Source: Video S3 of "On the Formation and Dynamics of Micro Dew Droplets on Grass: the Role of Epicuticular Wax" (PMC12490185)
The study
The authors cool wheatgrass leaves (first leaves of common wheat, Triticum aestivum) on a Peltier device and film water condensing from room air, to ask how the wax crystals on the leaf surface relate to the way dew forms.

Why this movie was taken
It compares two regions of the abaxial side of fresh 7-day-old leaves: the apex (left panel, AB_Apex) and the base (right panel, AB_Base). Both are cropped top views of horizontally mounted leaf sections, held 8 °C below the dew point (room about 24 °C, 60% relative humidity). Imaging is reflected-light optical microscopy with a 20x objective; no stain or fluorescent marker is described. Water-air interfaces reflect light and look bright. Leaf veins and surface undulations can put parts of the view out of focus. The methods state one image every 5 s from the start of cooling; no clock is printed, so the timing of this file is not confirmed. Scale bar 50 µm.

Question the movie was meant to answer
How does condensed water appear and change over time on the abaxial apex and the abaxial base, and do the two regions differ?

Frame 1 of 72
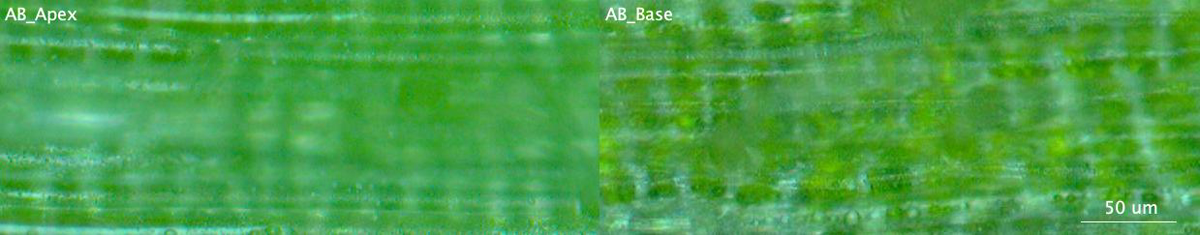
The system is the outer skin of a young wheat leaf, where water vapour meets the plant. Epidermal cells run in long files parallel to the veins and secrete a waxy cuticle, and in wheat the surface wax often forms tiny crystals, mainly platelets rich in primary alcohols. Such crystals generally roughen the surface and make it water-repellent, so dew should bead up, while smoother or sparsely waxed cuticle should let it spread. A grass leaf grows from a basal meristem, so the apex is its oldest tissue and the base its youngest; the base may therefore carry a less complete wax coat, though wax crystals are not resolved here. Cooling below the dew point tests how each region nucleates, holds and merges condensed water.

Both regions look essentially dry. The apex shows lengthwise cell files with bright, grainy reflections along their ridges, and the close-up contains no distinct droplets. At the base, the chlorophyll-rich mesophyll shows through the epidermis as green patches, perhaps because less light scatters at the surface, although focus could also explain this. A few small round features near the lower edge of the base view could be early droplets or surface structures; later growth would tell them apart.

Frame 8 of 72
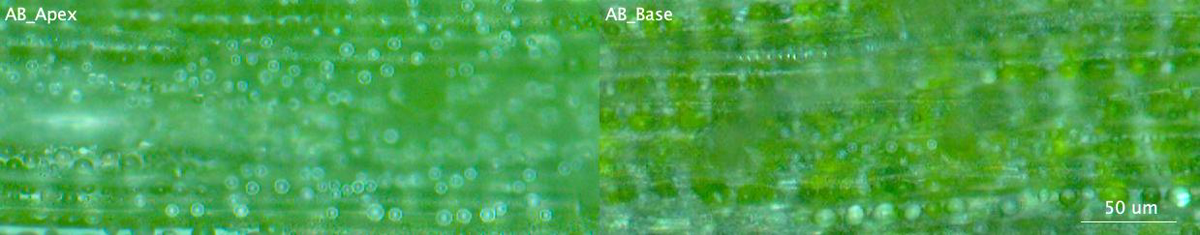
Water is nucleating on the cuticle and growing as separate beads, mostly by taking up vapour from the air. At the apex, round droplets appear along several epidermal files and reach roughly 5-8 µm, with their centres staying put. They enlarge quickly at first and then more slowly, as expected when vapour diffusion limits growth. Where beads crowd, coalescence has already begun: along a lower file three small beads become one about 9 µm wide between frames 6 and 7, and a pair nearby fuses in the same step. The round outlines suggest that the cuticle keeps water from spreading, probably through its wax, though a top view cannot give the contact angle. The fixed positions suggest preferred nucleation sites, perhaps wax edges or surface chemistry.

The base condenses water less evenly. The row near its lower edge enlarges, and two neighbours there fuse by frame 3, so this strip is ahead of the apex. A string of tiny points also forms along one upper cell file, perhaps following a groove or cell border. Growth now supports reading the earlier round features as droplets, and faint specks at the apex in frame 1 were probably nuclei too. Sparse detection elsewhere at the base may partly reflect focus.

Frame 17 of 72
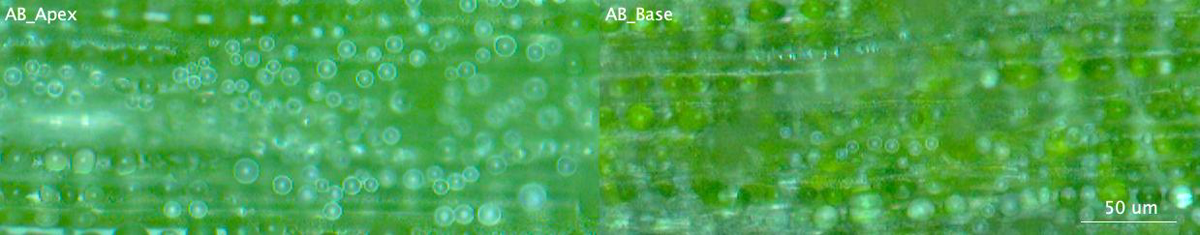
Dew at the apex is moving from growth by vapour alone to growth that includes coalescence, and the first water is leaving view. A bead that touches no other widens from about 8 to 10.5 µm, roughly doubling its volume. Four close neighbours along a cell file fuse into one bead about 13 µm across, near the width their combined volume predicts. Surface tension drives each fusion, and the merged drops round up again, so their edges can move over the cuticle, consistent with a water-repellent wax coat. A touching pair on the lowest file, about 12 and 10 µm wide, ends differently: both disappear between frames 15 and 16 and leave no enlarged survivor, so their water has either been thrown off or drained out of sight.

The base condenses on a different pattern. A row of small beads in mid-view grows slowly. Near the lower edge, two beads merge into a brighter body, which by the next sample is a larger, clear drop about 17-20 µm across, with green tissue and pale stripes showing through it. It then stays in place, so this merger kept its water. Similar rounded green spots elsewhere are probably also drops acting as lenses over the mesophyll.

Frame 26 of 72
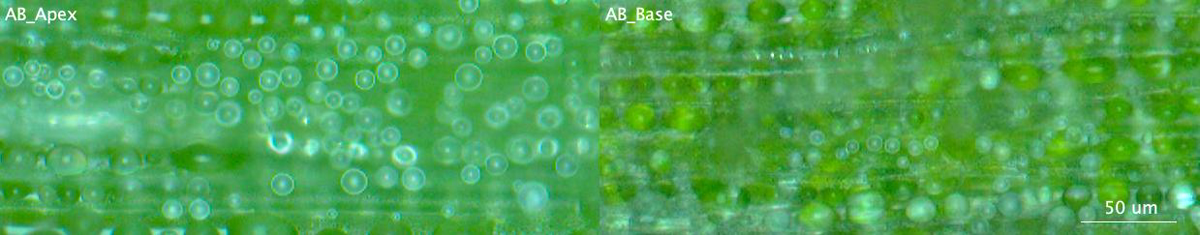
Coalescence now dominates at the apex, and part of its surface has been cleared of beads. Tight clusters along the upper cell files fuse into fewer, larger round drops, up to about 14 µm, while an isolated bead widens only from about 10.5 to 12 µm by vapour uptake. Along the lowest file a touching pair vanishes beside a bead of about 12 µm, which widens far too little to hold their water; three beads higher up go a few samples later, and finally that survivor disappears too. Merging drops may be jumping off: a companion movie from the same study shows droplets leaving an adaxial wheatgrass apex, though none is seen in flight here.

Not every vanished bead need be lost. A bead about 13 µm wide goes in the same step as a dark, clear body about 30 µm long appears along the groove beside it, so its water may have merged into that body.

At the base, the mid-view row grows slowly in fixed positions without clear merging, but coalescence is active around it. Two clear drops toward the upper margin fuse into one about 25 µm long, and a bead near the lower edge abruptly widens to about 17 µm and turns clear. The water from both mergers stays in view.

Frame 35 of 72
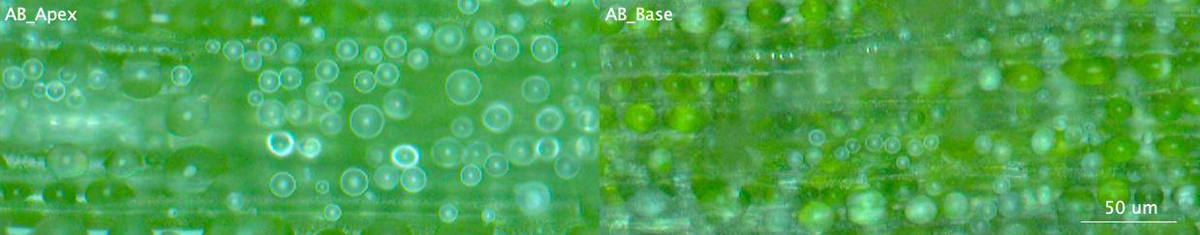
Coalescence at the apex now has two outcomes: water is kept in a larger drop, or it leaves the visible population. In mid-view a tight cluster along one cell file vanishes between samples, leaving no enlarged survivor. Shortly after, a nearby bead and its smaller neighbours fuse into one round drop of about 17 µm, roughly the size their combined volume predicts. Another small bead grows below the gap, so exposed cuticle still condenses vapour.

Further along the apex, four beads of about 11-14 µm disappear as a clear body with a bright centre, about 21 µm wide, appears beside them. Their combined volume predicts a sphere of almost exactly that width, so this is probably a merger that kept its water as a rounded drop, not a spread film. It may look clear because its widest level lies out of focus. Another clear body of similar width forms higher up from several smaller ones. A vanished bead is therefore not proof of lost water; the cluster without a survivor is the better case for jumping or drainage.

At the base, the mid-view row swells slightly in place without clear merging. Beside it, however, small drops fuse into one about 12 µm wide, and near the lower edge a dark drop gives way to a clear body.

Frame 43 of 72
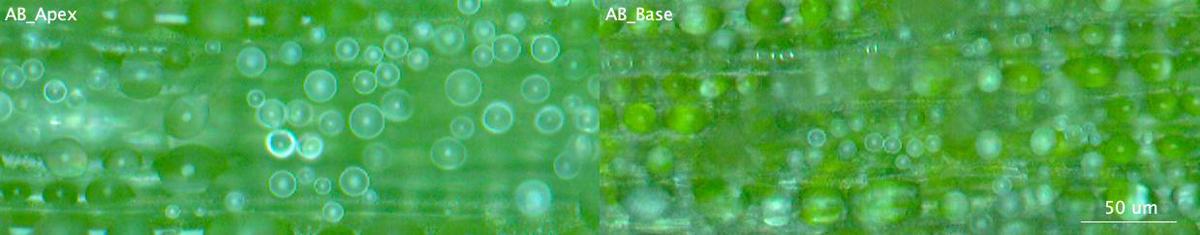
Coalescence at the apex is now often followed by loss of the water. A brightly ringed bead and its two neighbours vanish together between samples, and two touching beads higher up go in the same step. A few samples later three beads next to a larger, fainter one also go. That larger bead persists almost unchanged, so it did not absorb them. Higher up, by contrast, a cluster fuses into one round drop about 15 µm across, which stays in place. Merging drops may release enough surface energy to jump from low-adhesion wax, but none is seen in flight, and drainage out of focus remains possible.

The base keeps more of its merged water. Its central row of ringed beads barely changes, but a pair just beside it fuses into one drop about 13 µm wide. Droplets near the lower edge merge into clear bodies, the widest nearly 30 µm across. Green tissue and fine stripes show through them, supporting the earlier idea that such spots are water lenses. This local patch of base therefore appears to retain merged water, perhaps because its younger cuticle holds drops more strongly.

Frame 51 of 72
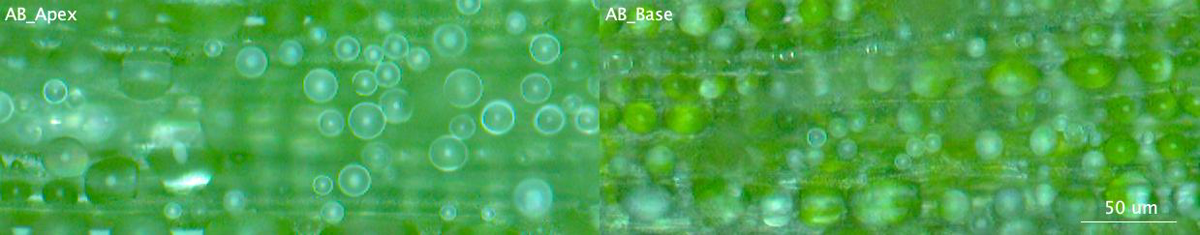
Coalescence at the apex now keeps water in some places and clears it in others. Two neighbouring clear bodies, roughly 22 and 40 µm wide, give way in one step to bright, angular reflections around a central spot. The dry cuticle here had no such reflections, and a dark, curved edge bounds them on one side, so the two bodies have probably merged into one taller drop that is out of focus. Another drop, close to 30 µm, forms where smaller ones had sat and persists. Ringed beads fare differently: three touching ones near the upper margin vanish together, and later the brightly ringed bead goes with its chain of touching neighbours. Two beads lying about 6 µm outside that chain disappear in the same step, while a small bead touching one of them survives. On artificial water-repellent surfaces a merging drop can sweep up neighbours in a domino fashion before leaving (PMC4698694); that may be happening here, but no moving drop is caught.

The base mostly retains its water. Two touching beads of its mid-view row, each about 10 µm wide, vanish as a soft-edged drop of about 11 by 14 µm appears beside them, enough to hold most of their volume. Toward the upper margin, a clear drop widens to about 25 µm as its neighbour disappears, again consistent with a merger.

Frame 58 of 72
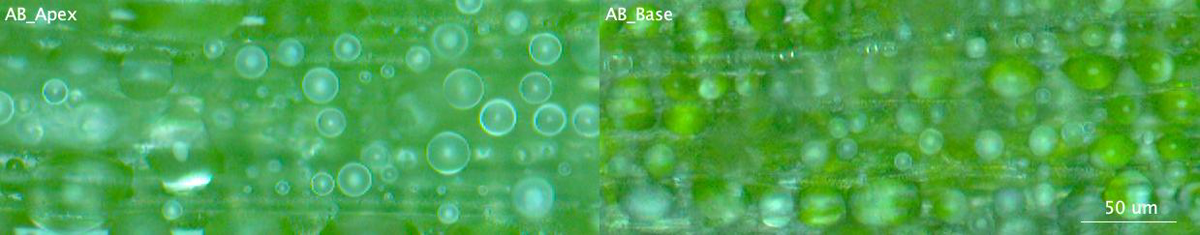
Dew at the apex is now cycling: bead contact removes water, and the cleared cuticle soon condenses new beads. A touching group of four, the largest about 18-20 µm across, vanishes in one step, and two touching beads above it go a few samples later, while the separate beads on either side survive barely changed. Two new beads then grow to about 7 µm within 4 µm of where two lost ones sat, supporting preferred nucleation sites that survive clearing. A dim, stationary crescent remains in the gap, so some water may have stayed behind; jumping is still only inferred.

Not every merger clears water. Lower down, a bead swells to about 22 µm as its small neighbour disappears, the width their combined volume predicts. Several large clear drops beside the bright reflections give way in one step to a single blurred body roughly 55 µm across. Its curved rim persists, so they have probably merged into one tall drop that stays on the leaf. The apex can therefore build large drops along this file while it clears beads elsewhere.

The base mostly keeps its water: a small cluster becomes one bead about 12 µm wide, and a clear drop widens to about 25 µm, again showing green tissue beneath.

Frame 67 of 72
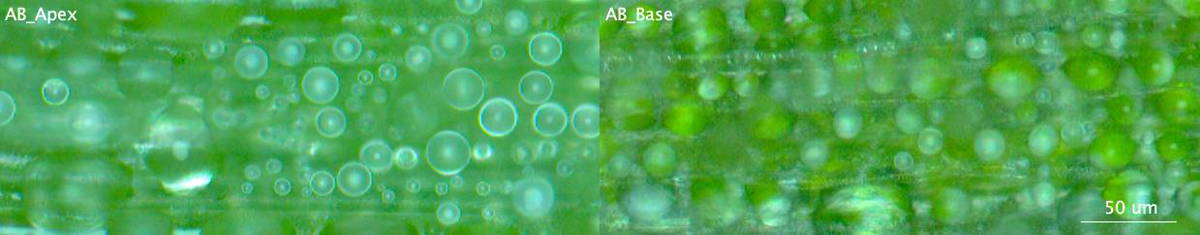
The base is now coalescing actively, and much of the merged water stays on the leaf. In mid-view, three beads of about 8-11 µm become one round drop about 14 µm wide beside a neighbour that does not change. Their combined volume predicts roughly that diameter, so this merger shows no detectable loss. Near the lower edge, two clear bodies give way in one step to a single body over 50 µm wide, streaked by reflections. It is wider than two merged spheres would be, so it may be flattened and pinned, or have taken in unseen drops. Retention is not universal: a clear drop further along fades abruptly, with no obvious enlarged survivor.

The apex is in a quieter, refilling phase. A small cluster fuses into a bead about 16 µm wide, new beads grow in cleared cuticle, and the large separate beads barely change. Losses are few: one sharply outlined bead about 10 µm wide, with no visible neighbour touching it, vanishes in one step, perhaps into an out-of-focus drop beside it. At the large blurred body, two small drops at its margin disappear as its edge extends, so it is probably still gathering water. Group clearing thus seems episodic, waiting until neighbours grow into contact.

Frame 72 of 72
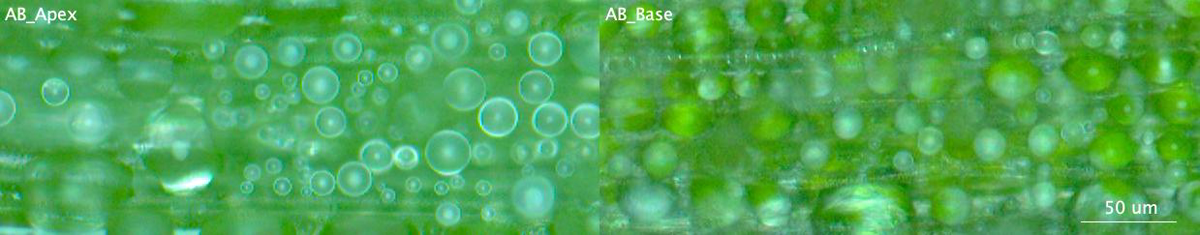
The base is still gathering its dew into fewer, larger bodies, while the apex is nearly static. Near the base's lower edge, a clear drop about 25 µm wide and a fainter neighbour hold their shape for several samples, then give way in one step to a body roughly 40 µm across. Green tissue still shows at its upper margin, so the water has probably merged and stayed on the leaf. Higher up, small beads appear to fuse into one faint ring, and a clear drop at the margin abruptly gains a bright centre, perhaps from another merger.

At the apex, one small bright bead beside a bead about 24 µm wide disappears. Absorption would widen that neighbour too little to detect, so this need not be a loss by jumping. Other beads barely grow.

Overall, the apex fills more evenly and repeatedly clears groups of beads, though it has also built large drops along one file. The base is patchier: its lower strip condensed and merged at least as early as the apex, its mid-view row lagged, and it mostly kept its water. Younger, less waxed cuticle could explain the retention, but grasses differ: waxes were already abundant in the youngest maize leaf zones studied, whereas growing barley leaves had little or none before expansion ended (PMC6948203). Wax is not resolved here.

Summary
The wheat epidermis provides a waxy, water-repellent cuticle on which cooling condenses vapour. At one image per 5 s, the movie lasts about 6 minutes; no clock is printed here, but companion movies of the same kind carry a 5 s clock. In frame 1 the apex shows only specks, while the base already has small drops near its lower edge. By frame 8 (about 35 s), beads sat in fixed places along apical cell files and the first close neighbours had fused in both regions. A touching apical pair vanished by frame 16 (75 s), and from then to about frame 54 (nearly 4.5 min) apical groups repeatedly disappeared on contact. Isolated beads grew more slowly with time, one from about 8 to 15 µm between frames 8 and 50. New beads had grown in cleared cuticle by frame 58. Other apical mergers kept their water, building clear bodies that probably reached about 55 µm (frames 34-53). The base merged drops throughout, into bodies over 50 µm wide by frame 62, and mostly kept them.

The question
Partly answered. Both regions condense discrete drops that grow from vapour and then coalesce. The apex fills densely and evenly, then repeatedly loses groups of ringed beads and refills. The base is patchier: its lower strip starts and merges at least as early as the apex, its mid-view row lags, and clear losses are rarer. The contrast is one of degree, since large merged drops also stay on part of the apex. A companion movie of another abaxial base shows water joining into a film, which this field does not, so one field does not represent a region. Uneven focus and unresolved wax prevent linking the difference to wax.

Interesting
1. Touching apical beads vanish together while most separate neighbours remain; in one case two beads about 6 µm outside the chain went too (frames 50-51). Coalescence may eject dew and sweep up neighbours, perhaps carrying spores or dust away. I am confident of the disappearance and moderately so of jumping, because a companion high-speed movie shows droplets leaving an adaxial apex, but no flight is seen here. High-speed side views of the abaxial apex would test this.

2. Two new apical beads appeared within about 4 µm of lost ones. The cuticle may carry lasting nucleation sites, or leftover water may reseed them. Confidence is moderate to low, from two cases. Repeated cooling and drying, drop mapping against random positions, then electron microscopy of the same sites would separate these.

3. A string of tiny points along one base cell file appears only after cooling, stays small while nearby drops enlarge, and thins out by frame 58, with others visible by frame 72. Fixed cuticle relief is therefore unlikely; water held at a cell border or groove fits better, with moderate confidence. Repeating the cooling on the same field and comparing surface topography would test this.

